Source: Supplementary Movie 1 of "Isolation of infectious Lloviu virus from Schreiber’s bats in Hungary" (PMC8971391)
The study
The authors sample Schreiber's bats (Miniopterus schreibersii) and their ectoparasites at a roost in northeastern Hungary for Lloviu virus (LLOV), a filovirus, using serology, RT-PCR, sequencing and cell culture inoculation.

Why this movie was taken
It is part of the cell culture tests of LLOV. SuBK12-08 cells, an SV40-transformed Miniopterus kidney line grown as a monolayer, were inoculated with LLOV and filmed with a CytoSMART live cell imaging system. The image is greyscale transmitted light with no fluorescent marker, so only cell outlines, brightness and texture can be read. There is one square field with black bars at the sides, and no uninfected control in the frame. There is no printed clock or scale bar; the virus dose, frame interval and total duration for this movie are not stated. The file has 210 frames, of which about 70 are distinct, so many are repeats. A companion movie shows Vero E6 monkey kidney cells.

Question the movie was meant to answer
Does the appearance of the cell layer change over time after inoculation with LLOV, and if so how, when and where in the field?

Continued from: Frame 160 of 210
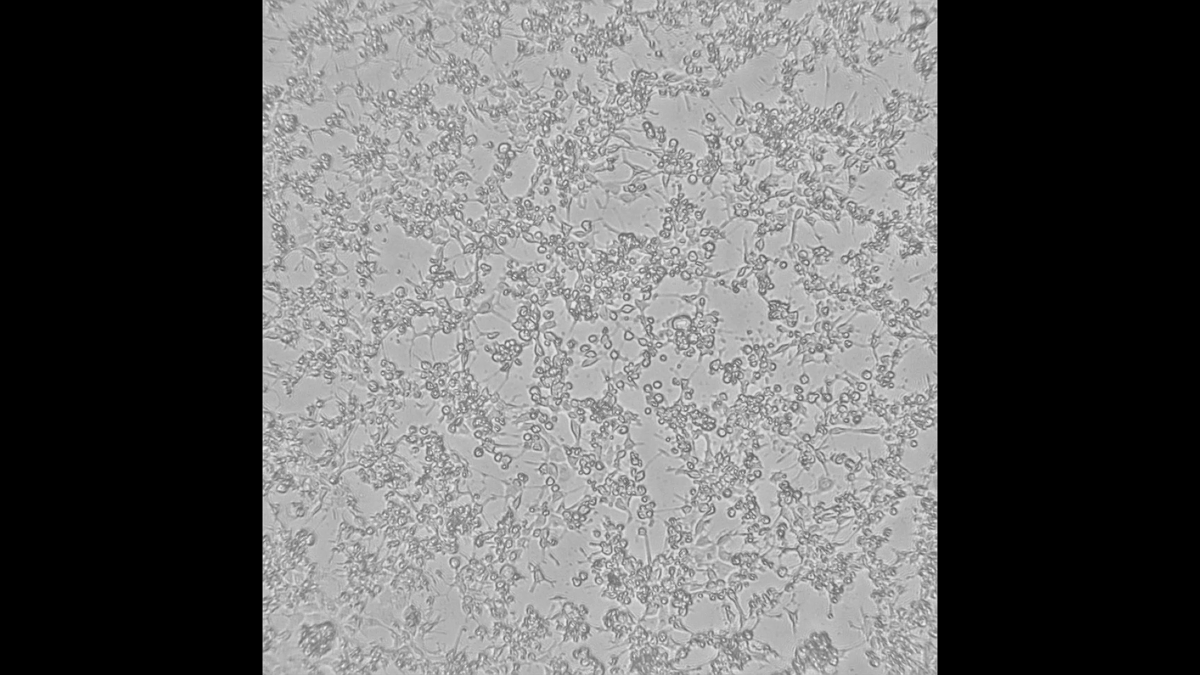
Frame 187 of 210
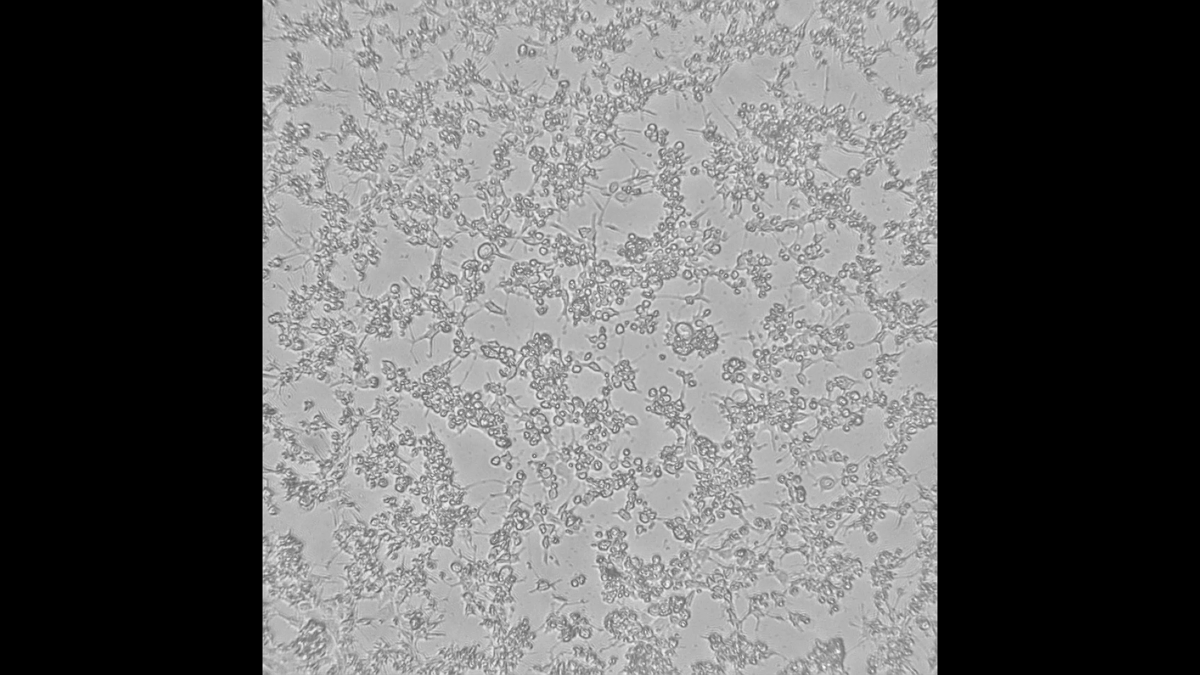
The bat kidney cell network is now fragmenting: cords shorten, break and gather into denser clumps, so neighbouring openings join. Just left of centre, a column of rounded cells stays joined to the group above until about frame 181. By frame 184 the link has parted and its upper end has dropped back into a compact clump, where it stays at frame 187. That abrupt recoil after slow thinning suggests a cord under tension losing its last attachment.

The large grainy cell, with small cells packed along one side, becomes a nearly isolated cluster. Below the centre, the surviving flat cells largely disappear as the openings widen. The long straight strand there is no longer evident after about frame 173, although the rounded cell it held stays near its place, and the branched cell's arms shorten, so even stubborn anchors are probably failing. Left of centre, a rounded cell that still keeps one spread process enlarges into a thin-walled sphere, probably swollen.

Many cells remain in clumps, so detachment still lags behind contraction. The cytopathic-like pattern deepens, but its viral cause remains unproven.

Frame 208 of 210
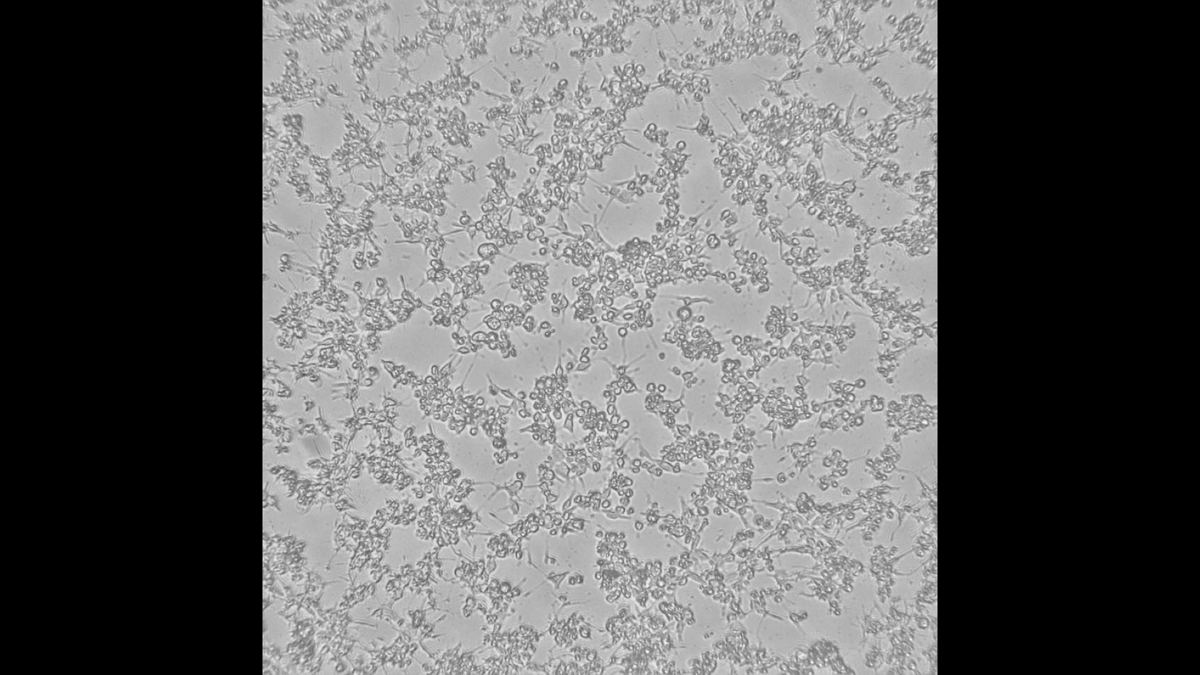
The bat kidney network keeps failing at its weakest links, and the freed pieces contract into islands. Left of centre, a cord of rounded cells still bridges to the compact clump at frame 187. By frame 190 the upper part of that clump has apparently torn from the column below and swung away with the cord, and by about 196 both have bunched together, leaving one broad opening. The freed piece moves as a unit, so most of its cells hold one another more firmly than they hold the dish. The break itself runs between rounded cells, so cell-cell contacts fail there too. Actomyosin tension probably drives the recoil. A neighbouring clump also becomes a nearly isolated ball.

The large grainy cell, long a fixed anchor, apparently leaves its cluster by frame 190 as a bright, refractile sphere. By frame 193 it is about a third narrower and dark-rimmed, and it then changes little. Final rounding or dying is likely, but lysis is not shown. The swollen sphere left of centre becomes indented and thick-rimmed by frame 205, probably losing volume. A few branched cells remain spread.

The layer has thus gone from near-continuous sheet to clumps and strands, through scattered openings that merged. This is consistent with LLOV cytopathic effect, but without a control the cause is unproven.

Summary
SuBK12-08 bat kidney cells form a sheet by gripping the dish and each other while actomyosin, unseen here, probably keeps them under tension. SV40 transformation probably encourages piling up, and rounded clumps are already present at frame 1. Through about frame 40 the cells crawl and regroup, and the sheet stays essentially continuous. Small gaps then open at scattered points: right of centre by about frames 49–52, low on the right by 61–67, and by 79 among the central polygonal cells. From frames 88 to 133 the gaps widen and merge, and the smooth, cell-free area rises more than threefold (a focus shift at 82–85 exaggerates the thinning just before). Cells retract into spindly and rounded forms, leaving thin strands and a network of cords. By frames 160–187 most flat patches below the centre are lost and cords break. By frame 208 clumps, cords and a few branched cells surround broad bare areas. Many cells remain attached, so bare area seems to grow mainly by contraction and clustering. Neither lysis nor viral replication can be read. The frames have no stated time scale.

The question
Yes, the layer changes after inoculation, from near-confluent sheet (frames 1–40) to clumps and cords (frame 208). The first gaps appear at about frames 49–67, loosening is clear by 70–79, unmistakable by 106–133, and continues to the end. It starts at many separate points and becomes field-wide. The centre and the area toward the right edge open early, while flat patches to the left and below the centre last longer. No single focus spreads outward.

The movie answers when, how and where clearly, but attribution to LLOV only partly. The authors label it a cytopathic effect. In other work recombinant LLOV replicates in and buds from this line, which can otherwise be kept for up to two weeks without passaging and shows no cytopathic effect [PMC8849519]. That favours the virus, yet without an uninfected control or viral marker in this film, overgrowth, spent medium or inoculum toxicity remain possible.

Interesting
1. Cells seem to lose the dish before they lose each other: between frames 187 and 196 a cord and part of a clump swing away as a unit. The break runs between rounded cells, however, so cell-cell contacts also fail. Ebola glycoprotein can disrupt both kinds of adhesion [PMC2936550]. Confidence is moderate for the order, low for the cause. Test: stain integrins, focal adhesions and cadherins; express LLOV glycoprotein alone; inhibit myosin.

2. Gaps begin at scattered points without a spreading plaque, whereas in the companion Vero E6 movie rounded cells first gather in discrete foci that grow before many holes open. Many bat cells may have been infected together, or a culture-wide stress may act on weak spots; dose and cell type could also differ. Confidence is high for the pattern, low for the cause. Test: stain viral antigen over time in both lines, with mock and inactivated-virus wells.

3. A large, grainy central cell rounds up early, at about frames 49–61, yet holds its place while its neighbours retract, and apparently becomes a small, dark-rimmed sphere only by frame 193. Loss of spreading and loss of anchorage may therefore be separate steps. Confidence is low, from one tracked cell. Test: track many cells with DNA content, viral antigen and death markers.

